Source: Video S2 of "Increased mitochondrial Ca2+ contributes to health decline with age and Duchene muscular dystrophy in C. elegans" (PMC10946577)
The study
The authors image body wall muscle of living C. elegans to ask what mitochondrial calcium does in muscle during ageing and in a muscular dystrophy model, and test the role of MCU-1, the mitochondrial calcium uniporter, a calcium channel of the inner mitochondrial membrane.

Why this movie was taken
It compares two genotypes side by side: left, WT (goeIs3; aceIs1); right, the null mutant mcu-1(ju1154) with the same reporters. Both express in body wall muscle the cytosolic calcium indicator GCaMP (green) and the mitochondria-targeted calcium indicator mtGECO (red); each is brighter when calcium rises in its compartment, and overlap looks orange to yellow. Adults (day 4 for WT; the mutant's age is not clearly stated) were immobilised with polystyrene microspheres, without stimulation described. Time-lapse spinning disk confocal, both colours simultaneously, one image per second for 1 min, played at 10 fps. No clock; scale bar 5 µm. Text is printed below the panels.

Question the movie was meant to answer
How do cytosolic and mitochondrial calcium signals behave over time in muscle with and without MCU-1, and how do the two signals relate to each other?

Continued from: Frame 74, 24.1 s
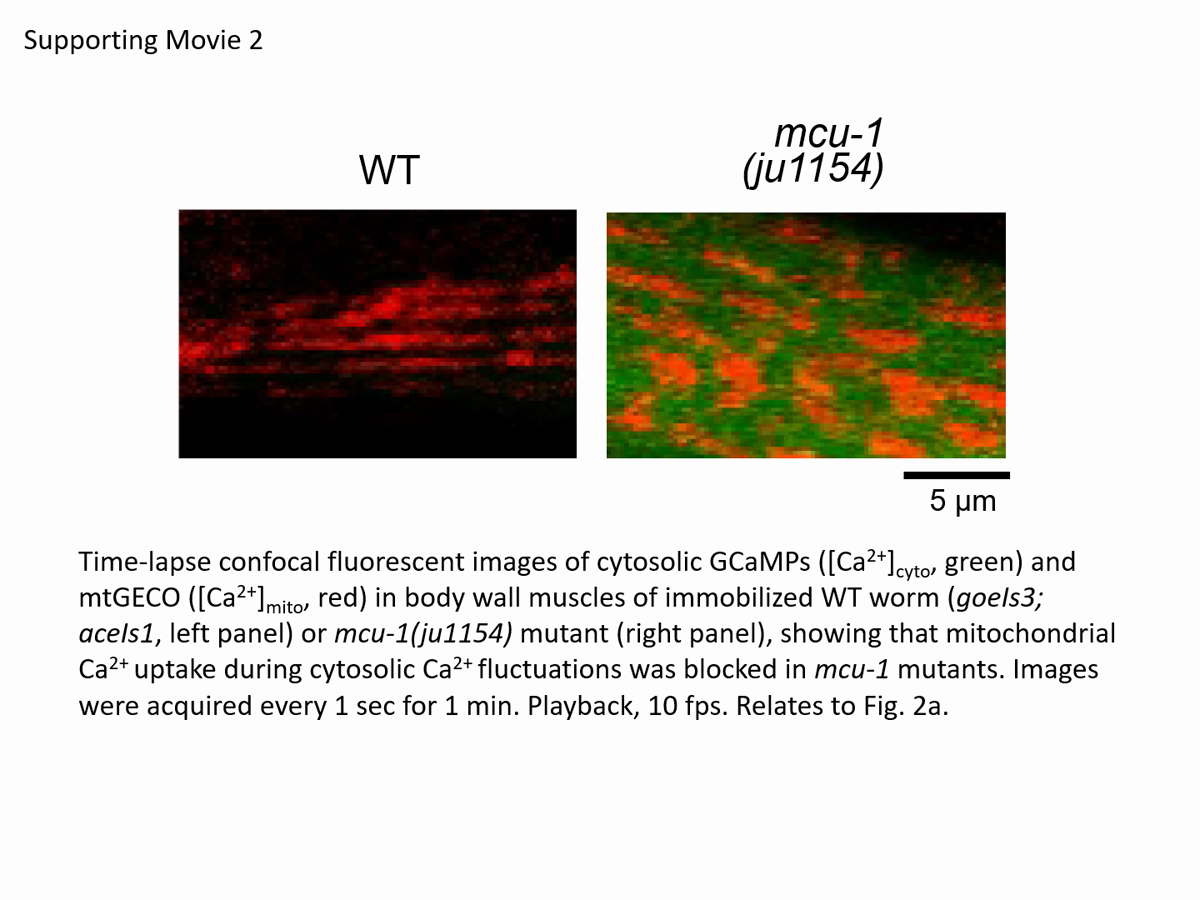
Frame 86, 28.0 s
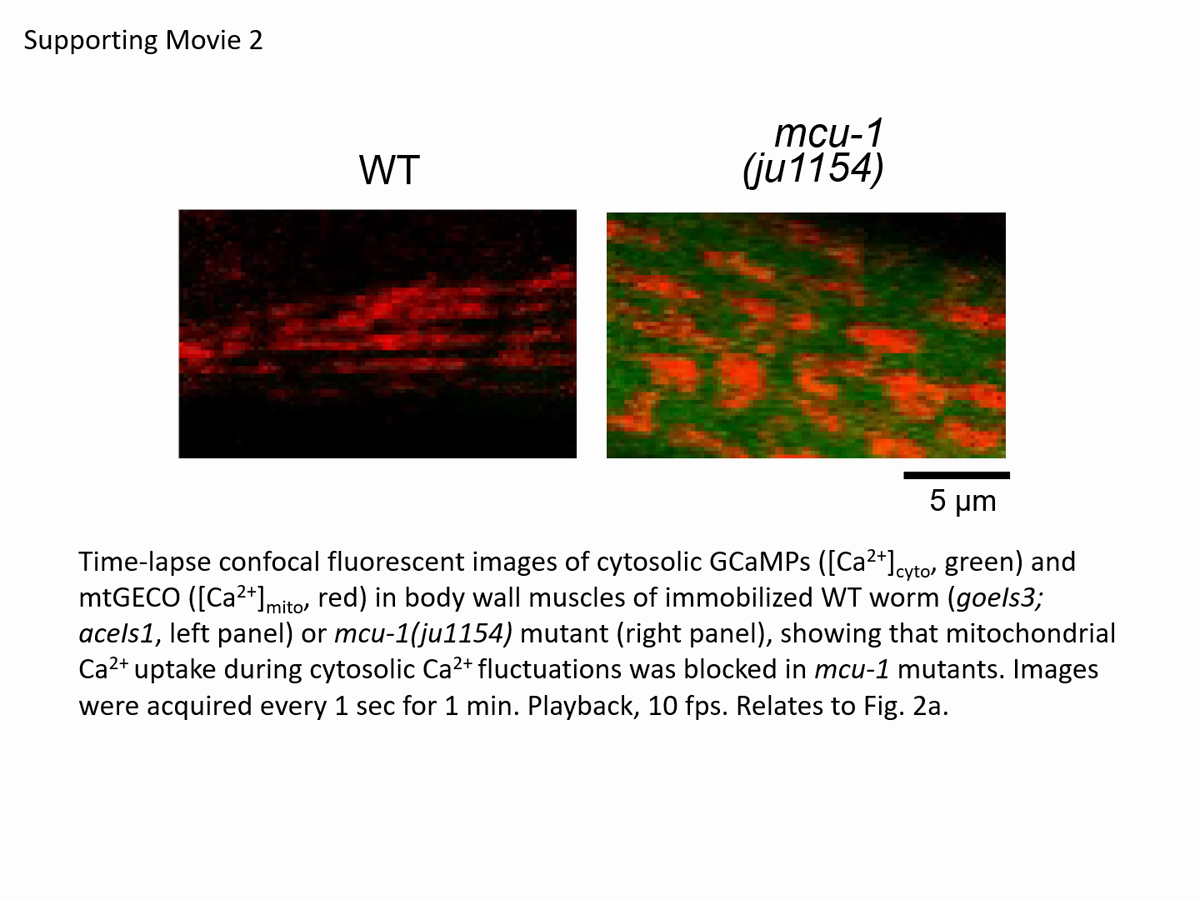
The mutant muscle is still clearing calcium from its second rise, slowly and without new excitation. GCaMP dims by another fifth throughout the visible cytosol between 24 and 28 s, so that nearly all of the rise is now undone some eight seconds after its peak. This slow tail probably reflects pumps working against a smaller remaining load, perhaps with some continuing leak or entry, although GCaMP bleaching could contribute.

The mutant's mitochondria stay in nearly the same places and show no clear mtGECO change while the cytosol falls, so a late matrix response to the second rise has still not appeared.

The WT cytosol remains nearly dark. Its mitochondria lose only a little more mtGECO signal, about a twentieth, so most of the matrix unloading may be over, or it has become too slow to distinguish from bleaching here.

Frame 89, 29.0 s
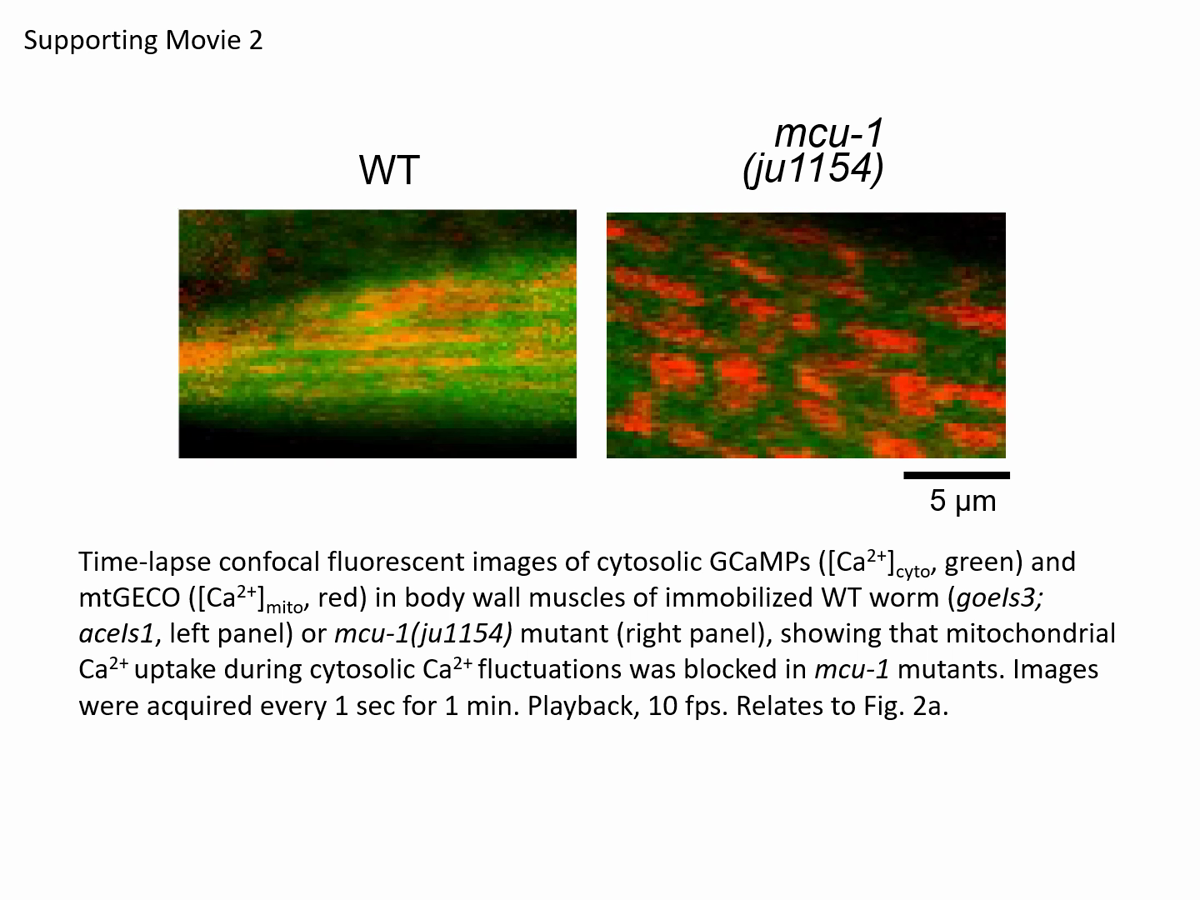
The WT muscle has fired a second cytosolic calcium transient, about 15 s after the first. GCaMP again goes from nearly dark to bright across the whole visible muscle within one second, so calcium had been cleared well enough for the cell to respond fully again. The mitochondria again slide along the fibre in the same direction, by roughly half a micrometre or more, so the muscle contracts with each rise. The repeat supports spontaneous bursts of action potentials as the trigger, probably with some sarcoplasmic reticulum release.

The WT mitochondria, which had faded since the first transient, brighten in the same image. Renewed uptake through MCU-1 would contribute to this, and bleaching alone cannot reverse a fade. Overlapping GCaMP light still accounts for most of the jump, so the test is again whether mtGECO stays above its 28 s level once the cytosol empties.

The mutant muscle continues its slow recovery, with GCaMP slightly dimmer. Its mitochondria shift a little in outline, probably through small movement or focal drift, and show no clear mtGECO rise.

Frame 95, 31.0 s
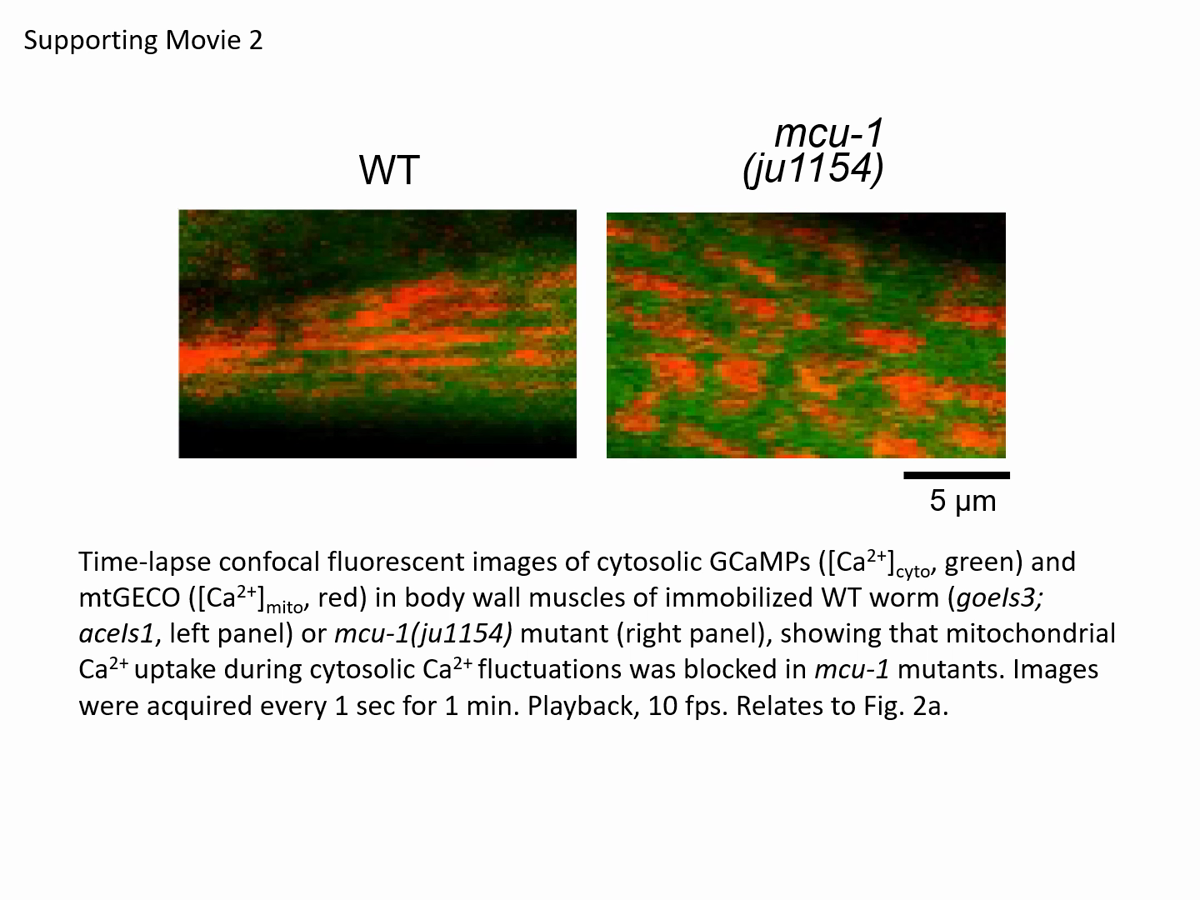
The WT muscle is clearing its second transient much as it did the first. GCaMP stays at its peak for about a second, then falls across the muscle to a little over half by 31 s. Repeating this plateau and fall suggests a stereotyped event: firing and release end, then SERCA and plasma membrane pumps take over.

The WT mitochondria remain strongly lit by mtGECO as the cytosol empties, and their strands look brighter than in their faded state at 28 s. The signal over them falls much less than GCaMP does, so a second matrix calcium load is the likelier explanation, as expected for uptake through MCU-1 followed by slower export. Enough cytosolic GCaMP remains that the size of the load cannot yet be read.

The mutant muscle starts a third cytosolic rise, GCaMP brightening throughout the visible cytosol between 30 and 31 s after its long decline. The small gain over its mitochondria is no larger than between them, as overlapping GCaMP light would produce, without a clear mtGECO gain. It is too early to exclude a later response.

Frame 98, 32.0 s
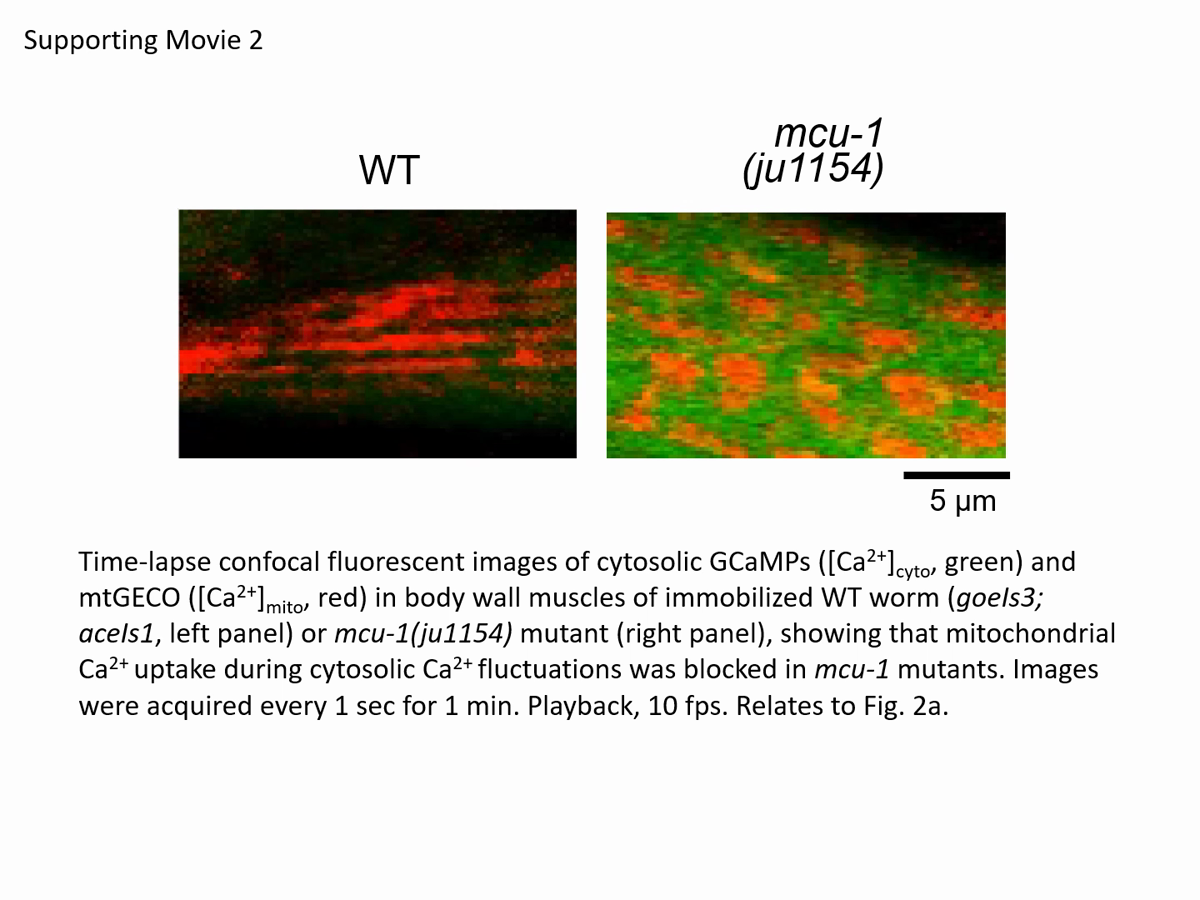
The two muscles now do opposite things: the WT muscle is emptying its cytosol while the mutant's third calcium rise gathers speed. WT GCaMP falls by half again in this second, to about a quarter of its peak, three seconds after the second transient began, so the pumps are again restoring the quiet level.

The WT mitochondria keep bright mtGECO strands while the surrounding cytosol darkens. Their signal is roughly a third above its 28 s level even after allowing for the GCaMP light that remains, so the matrix is at or near its fullest as the cytosol empties. Calcium taken up through MCU-1 would explain this, although slow unbinding from mtGECO could prolong the signal.

In the mutant, GCaMP brightens strongly across the visible cytosol, as continued entry and release outpace the pumps. Signal over its mitochondria rises by less than between them, which indicates added GCaMP light rather than a clear mtGECO gain. Whether any matrix signal remains must be judged once this rise subsides.

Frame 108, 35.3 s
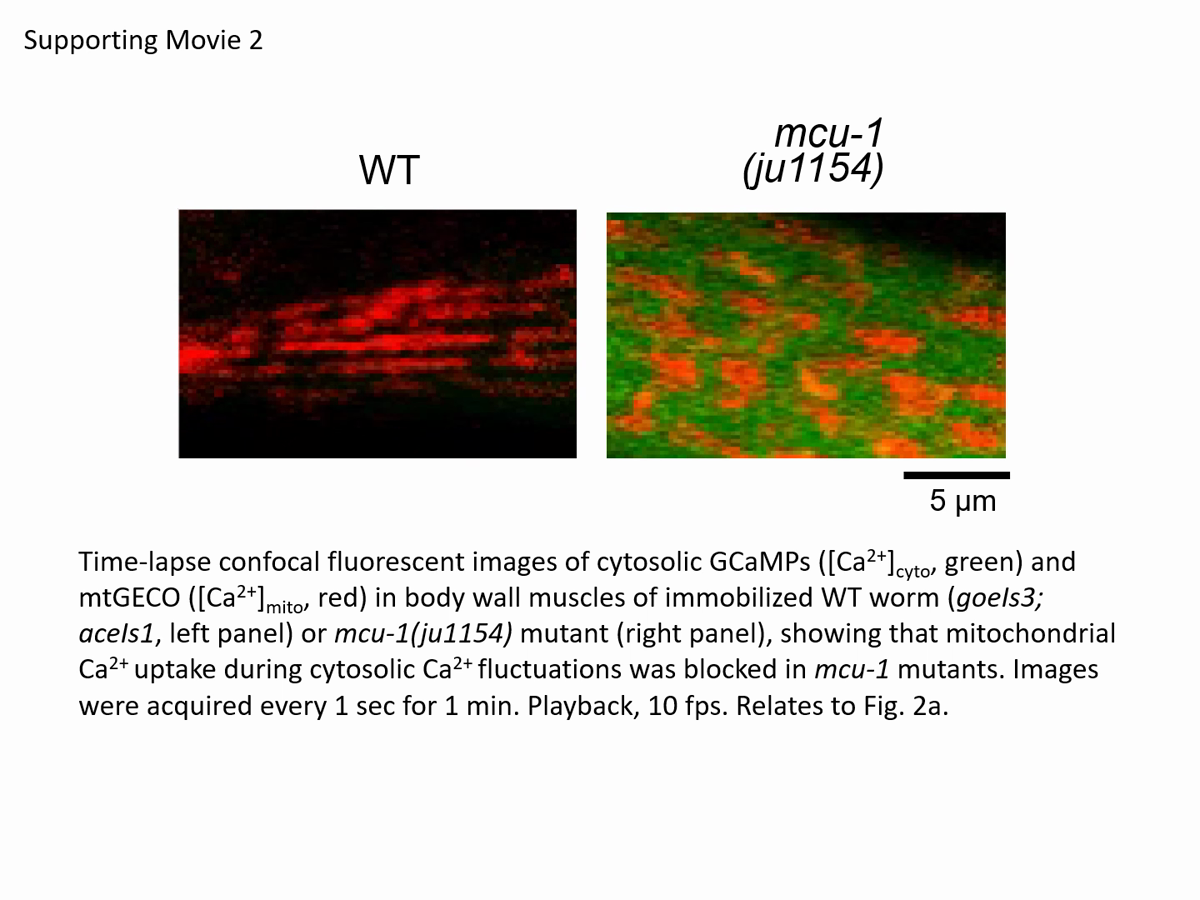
The mutant muscle is now clearing its third cytosolic rise, which peaked near 32 s. GCaMP dims step by step throughout the visible cytosol over about three seconds but is still well above darkness at 35 s, so the pumps again outpace entry and release without a steep drop. The mutant's mitochondria lose the added GCaMP light and show no clear mtGECO gain. A third rise has thus passed without a detectable matrix response, at least so far, as expected if rapid uptake needs MCU-1.

The WT cytosol clears most of its remaining quarter by about 34 s, and no new transient follows. Its mitochondria remain clearly lit by mtGECO and dim only slightly from 32 to 35 s, mostly because the last overlapping GCaMP light disappears, so the matrix still holds nearly all of its load. They also slide back along the fibre, as relaxation follows the fall in calcium.

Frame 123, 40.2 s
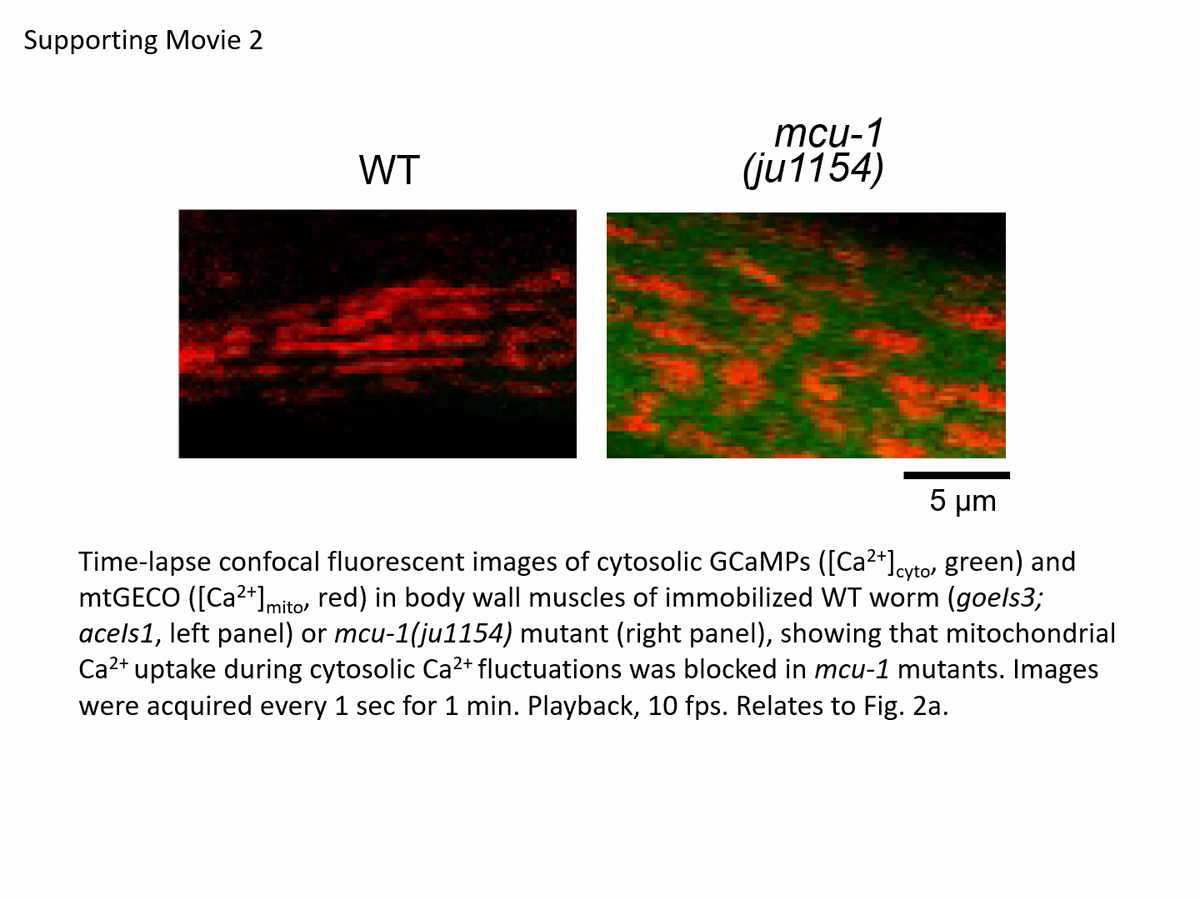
The mutant muscle keeps clearing calcium from its third rise, at a gradual pace. GCaMP dims throughout the visible cytosol from 35 to 40 s, with no new rise, yet remains visible between the mitochondria. This again looks like a slow tail, with pumps probably working against continuing leak or entry, and bleaching may add to it. The mutant's mitochondria lose their remaining yellow-orange tint and hold nearly the same places, with no clear mtGECO gain. The reservation about a late response to this third rise can now largely be dropped, at least for the eight seconds after its peak.

The WT cytosol stays nearly dark while its mtGECO strands dim further, keeping their parallel pattern. The fade therefore continues after the last GCaMP residue has gone, so overlapping light cannot explain it. A matrix slowly exporting calcium taken up through MCU-1 fits best, and the mutant's mtGECO shows no comparable fade. Bleaching or slight focal drift could still contribute.

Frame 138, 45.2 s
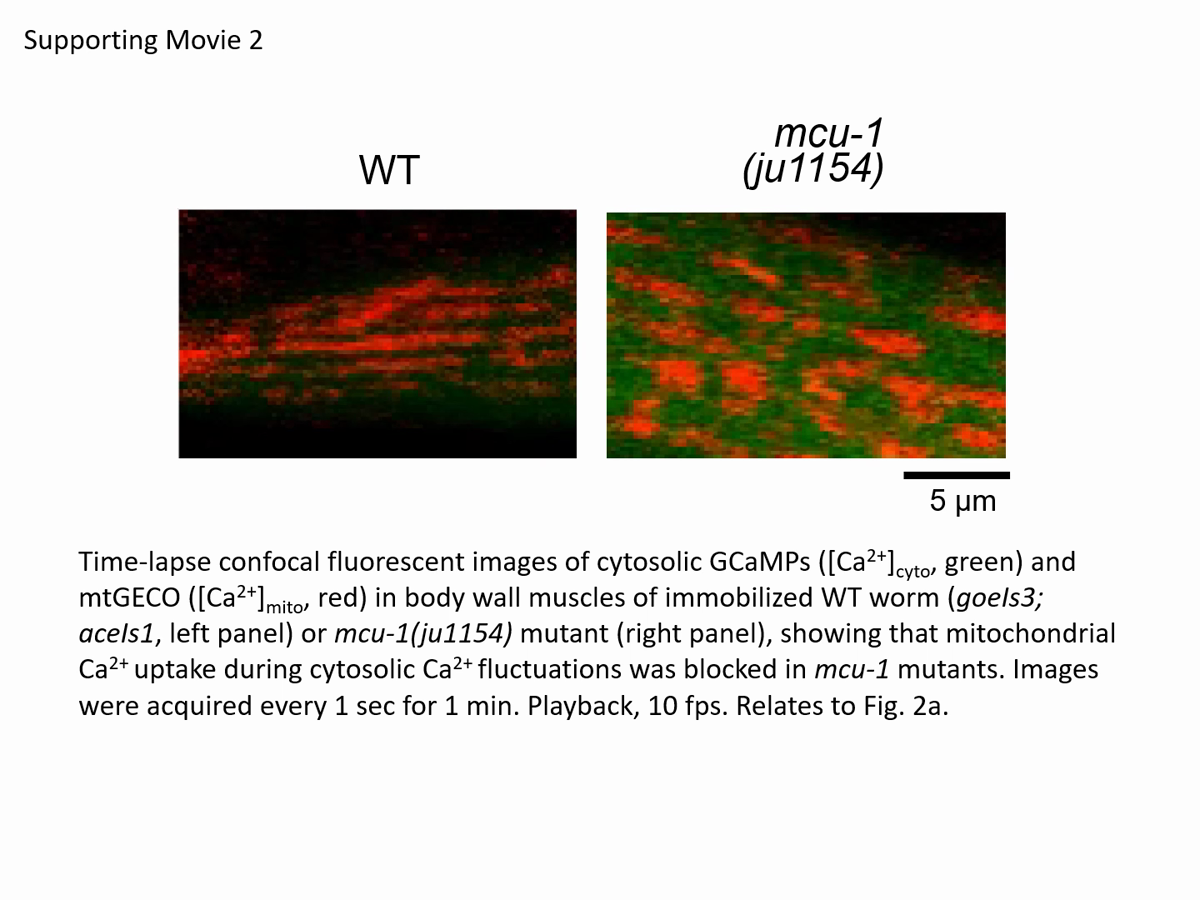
The WT muscle stays quiet until 44 s, then its cytosolic calcium begins to rise. A faint GCaMP signal appears around and between the mitochondria at 45 s, about 16 s after the second transient began. This may be the first moments of another transient, caught before calcium is high, or a smaller entry or release event. It is about a fifth as strong as the two earlier one-second jumps, only one image shows it, and the mitochondria have not yet slid along the fibre, so contraction has not visibly begun.

The WT mitochondria lose a little more mtGECO signal before this rise, less than a tenth in four seconds, so matrix unloading is slow and nearly complete. They are now less sharply set off from the cytosol, which overlapping GCaMP light would explain; no uptake is evident yet.

The mutant muscle lowers its cytosolic GCaMP further until 44 s, to the dimmest level so far, and then brightens slightly throughout the visible cytosol at 45 s. This may be the start of a fourth rise, but one image cannot establish it. Its mitochondria shift a little in outline but show no clear mtGECO change.

